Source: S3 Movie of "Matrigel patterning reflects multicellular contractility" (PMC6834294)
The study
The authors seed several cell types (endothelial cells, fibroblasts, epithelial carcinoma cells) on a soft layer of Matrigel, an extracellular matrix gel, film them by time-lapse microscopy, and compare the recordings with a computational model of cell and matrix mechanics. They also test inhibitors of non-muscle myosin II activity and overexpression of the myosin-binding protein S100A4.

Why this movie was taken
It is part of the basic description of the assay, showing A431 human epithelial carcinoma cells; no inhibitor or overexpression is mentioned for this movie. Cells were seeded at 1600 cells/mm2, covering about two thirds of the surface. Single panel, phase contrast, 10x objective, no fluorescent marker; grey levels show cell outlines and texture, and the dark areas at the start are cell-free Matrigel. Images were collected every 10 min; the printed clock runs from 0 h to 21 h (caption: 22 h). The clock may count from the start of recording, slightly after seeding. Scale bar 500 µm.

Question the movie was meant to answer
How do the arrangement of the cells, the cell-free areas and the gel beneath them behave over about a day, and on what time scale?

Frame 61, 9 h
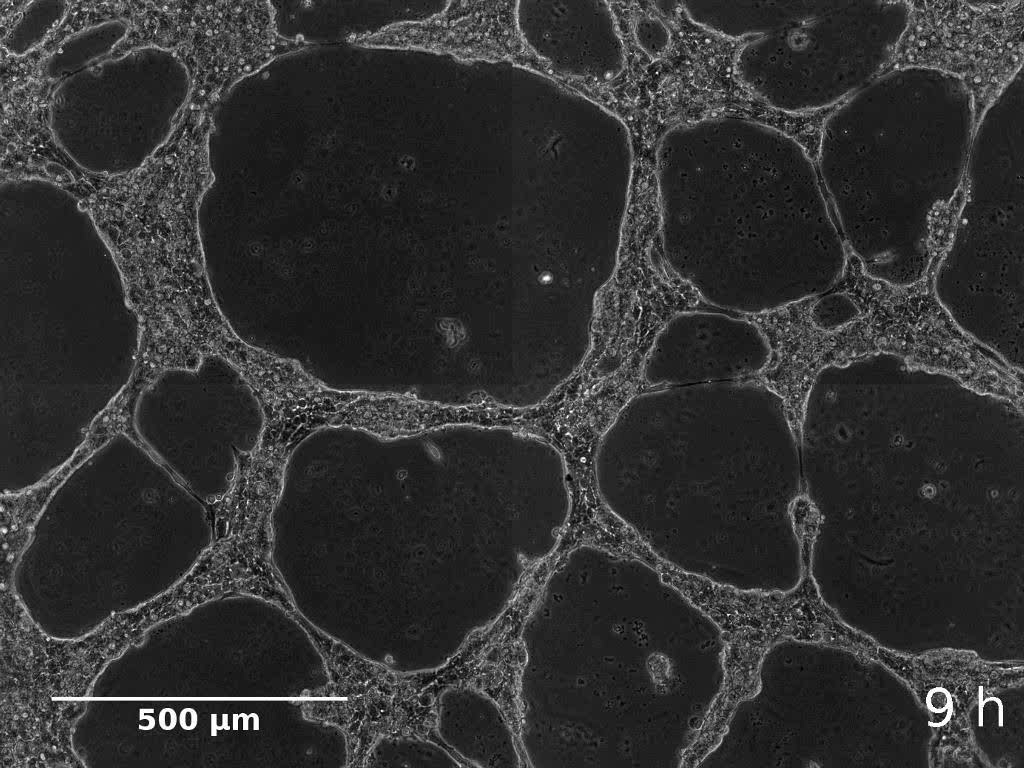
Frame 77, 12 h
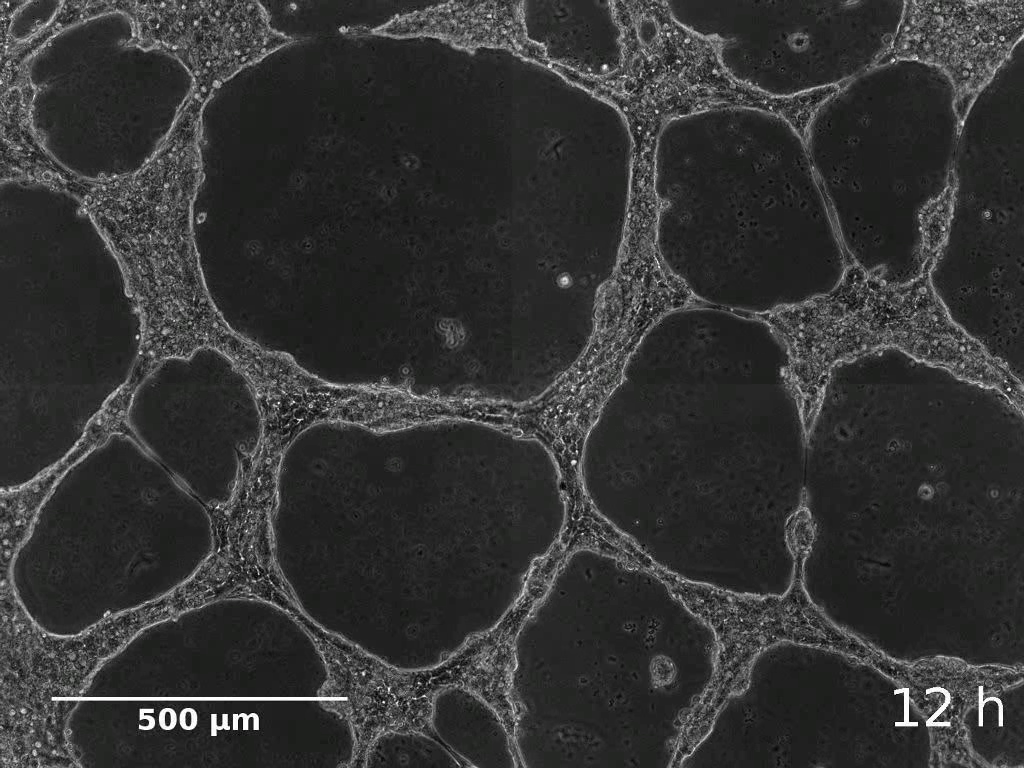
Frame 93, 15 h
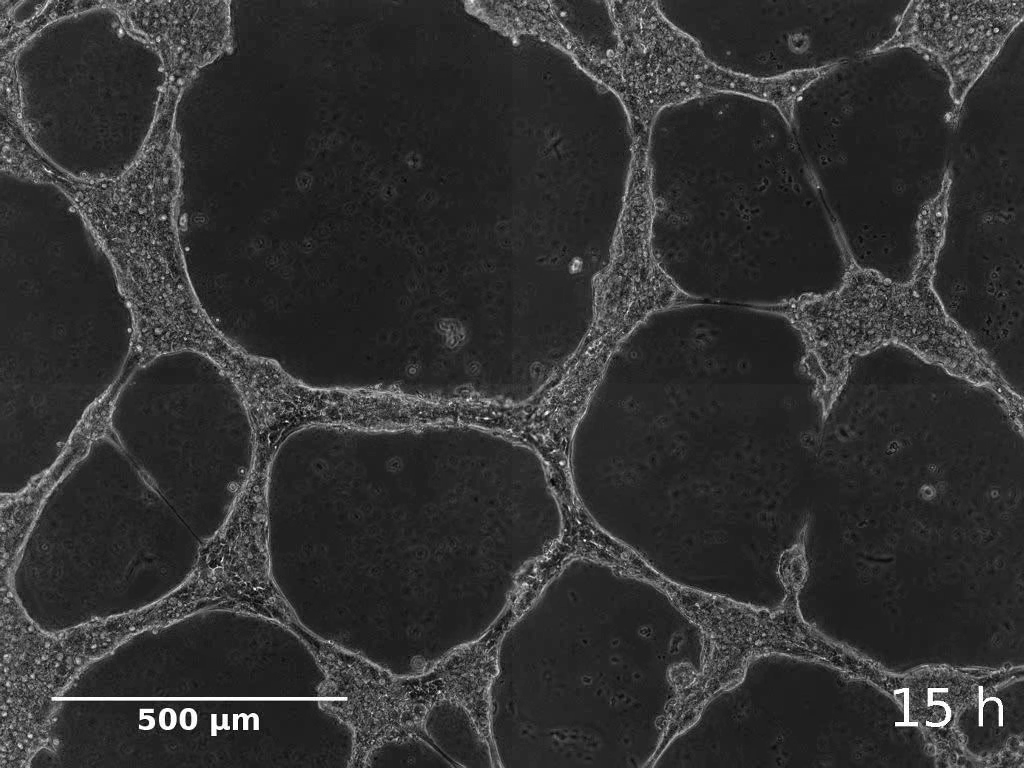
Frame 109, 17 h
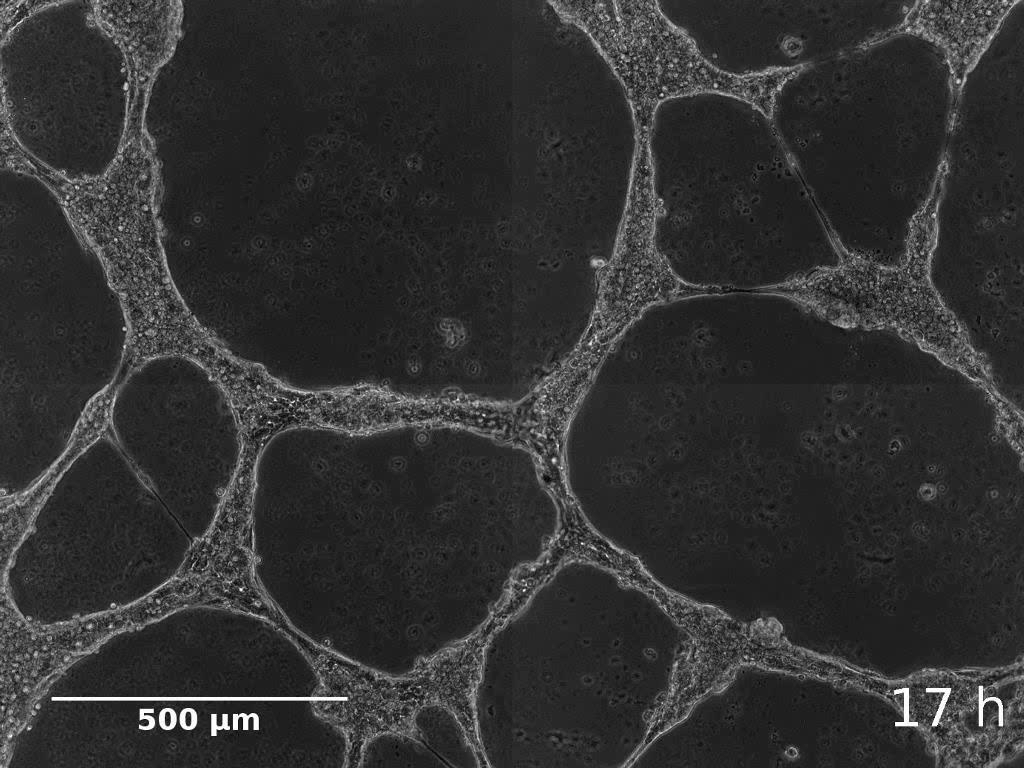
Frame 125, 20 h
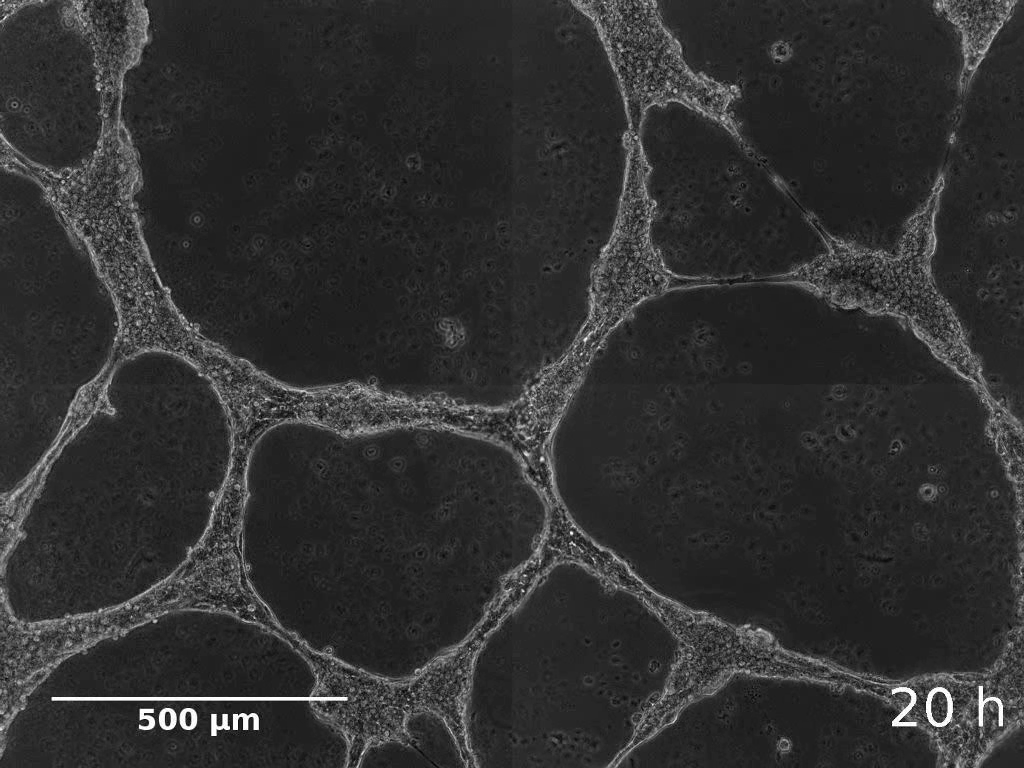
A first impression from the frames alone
Nearly invisible threads keep carrying load across bare spans. Frames: facing tissue points more than 100 µm apart, with little or nothing visible between them, stay sharp for an hour or more, then recoil in opposite directions within about 10 min. Opposite, simultaneous recoil implies a mechanical link. Inference: a stretched matrix cable or very thin cell processes outlast the cellular bridge. Myosin tension alone within each stump would round it sooner.

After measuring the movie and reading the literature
Tissue ends stay taut across seemingly empty gaps
In two thinning cords of carcinoma cells on a soft gel, the facing ends stayed pulled to points for about one to one and a half hours after nothing could be detected between them, then sprang apart within one ten-minute frame, which suggests that an unseen thread still carried load.

What cannot be said comes first. No one cut the empty span, labelled matrix or actin, or filmed faster than one frame per 10 min, so load is inferred from recoil and the material of any link is unknown.

What is seen: cords of A431 cells on Matrigel thin, part and let holes merge. In 2 of 2 places named by the first reader, the ends stay pointed after the gap looks empty and then recoil. In the strand above the central hole, striations and a bead of cells join the stumps until frame 80. The bead then jumps left, but both stumps stay sharp. For frames 82-91, about 1.5 h, the gap is 103-119 µm and its line contrast is no greater than at the same place later. At 91->92 each tip springs back about 100 µm and blunts. The right-hand cord shows a bead-bearing thread until frame 90, then about 1 h with no detectable line, then a two-sided jump at 96->97. This case is less clean: the gap creeps open and the upper tip retracts in the preceding frames. Nearby debris is static.

Of five other movies opened, one repeats the recoil. In S10's mutant panel, one strand holds a nearly stationary gap for about 3 h and both ends leave at 140->141. A second, around 146->147, recoils mostly at one end, just after a visible thread is lost. So both ends leave together in 3 of 4 events, and loss of detectable contrast beforehand was tested and found in 2 of 2. One-sided retractions were not counted, and S9 contains a free end that simply shortens. S9's control panel is this same recording.

A thin strained link is the simplest reading. Gel is the likelier material because S10 shows pale parallel lines running past the last cells, and HUVEC cultures at higher magnification show resolved threads, but cell processes are not excluded, and separate release of two adhesions remains possible. Compression hides faint detail.

The source paper already reports that narrow clusters 'break and retract' and attributes patterning to failure of a cell-gel composite. Fig 1C, the only figure opened, skips these hours. The nearest other paper opened infers force along matrix fibres between endothelial cells. What is left as new is small: in two A431 cords, release lags the loss of any detectable bridge by about 1-1.5 h.

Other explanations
1) Thin cell processes as the link, about 0.25. For: cells visibly thin into the thread; filopodia are common in A431. Against: spans of 100-200 µm lasting hours. Not excluded; a mixture is possible.
2) Each tip attached separately to the gel or dish and released independently, about 0.15. For: spindle fragments persist in open areas in S10; the right cord's upper tip retracts before the final jump; S10 event (b) is mostly one-sided. Against: same-interval release in 3 of 4 events, facing tips, threads seen earlier.
3) A transparent gel sheet, not a thread, tears, about 0.1. For: the paper treats holes as ruptured gel. Against: debris in the right-hand gap stays still, so a sheet would have to lie above it.
4) Imaging artefact: compression contributes to the apparent emptiness, but cannot make the recoil.
5) Internal myosin tension alone keeps the stumps sharp: <0.05, since both ends blunt within a frame on release.

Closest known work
PMC6834294 (source, opened): reports narrow clusters breaking and retracting and failure of a cell-gel composite; its model does not distinguish cell from gel. Not described in the parts read: ends remaining taut across a span with nothing detectable in it.
PMC6327038 (nearest other paper, opened by passages): endothelial cells on Matrigel and synthetic fibres recruit and bundle matrix; aligned fibres spanning neighbouring cells, up to 300 µm, are inferred to transmit force. Same: tensed matrix tracks between cells. Differs: endothelial, assembly stage; no rupture of a bare span in the passages read.
PMC12524158 (opened by passages): fibroblast cords on Matrigel; nothing on tension or recoil found.
PMC7612859 (abstract only): Matrigel is mostly linear over a wide strain range.
From memory, untested leads: 1990s matrix cables between endothelial aggregates; laser-cut collagen lines between mammary acini.
Left as new: the lag of about 1-1.5 h in two A431 cords.

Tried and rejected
Before-minus-after averaging revealed no hidden fibre in the top gap and only a doubtful one in the right gap in frames 92-96. Line contrast found no signal in the last 10 frames (top) or 6 frames (right), although it did find the thread earlier, so persistence of the thread is inferred. Bead tracking is unreliable after frame 91. Automatic gap measurement in S10 failed and its replacement was unstable; S10 rests on kymographs and enlarged frames. Texture tracking failed at the top tips at 91->92. S9 control dropped as an independent repeat. An earlier estimate that coincidence was improbable is withdrawn, since the events were selected after the fact.

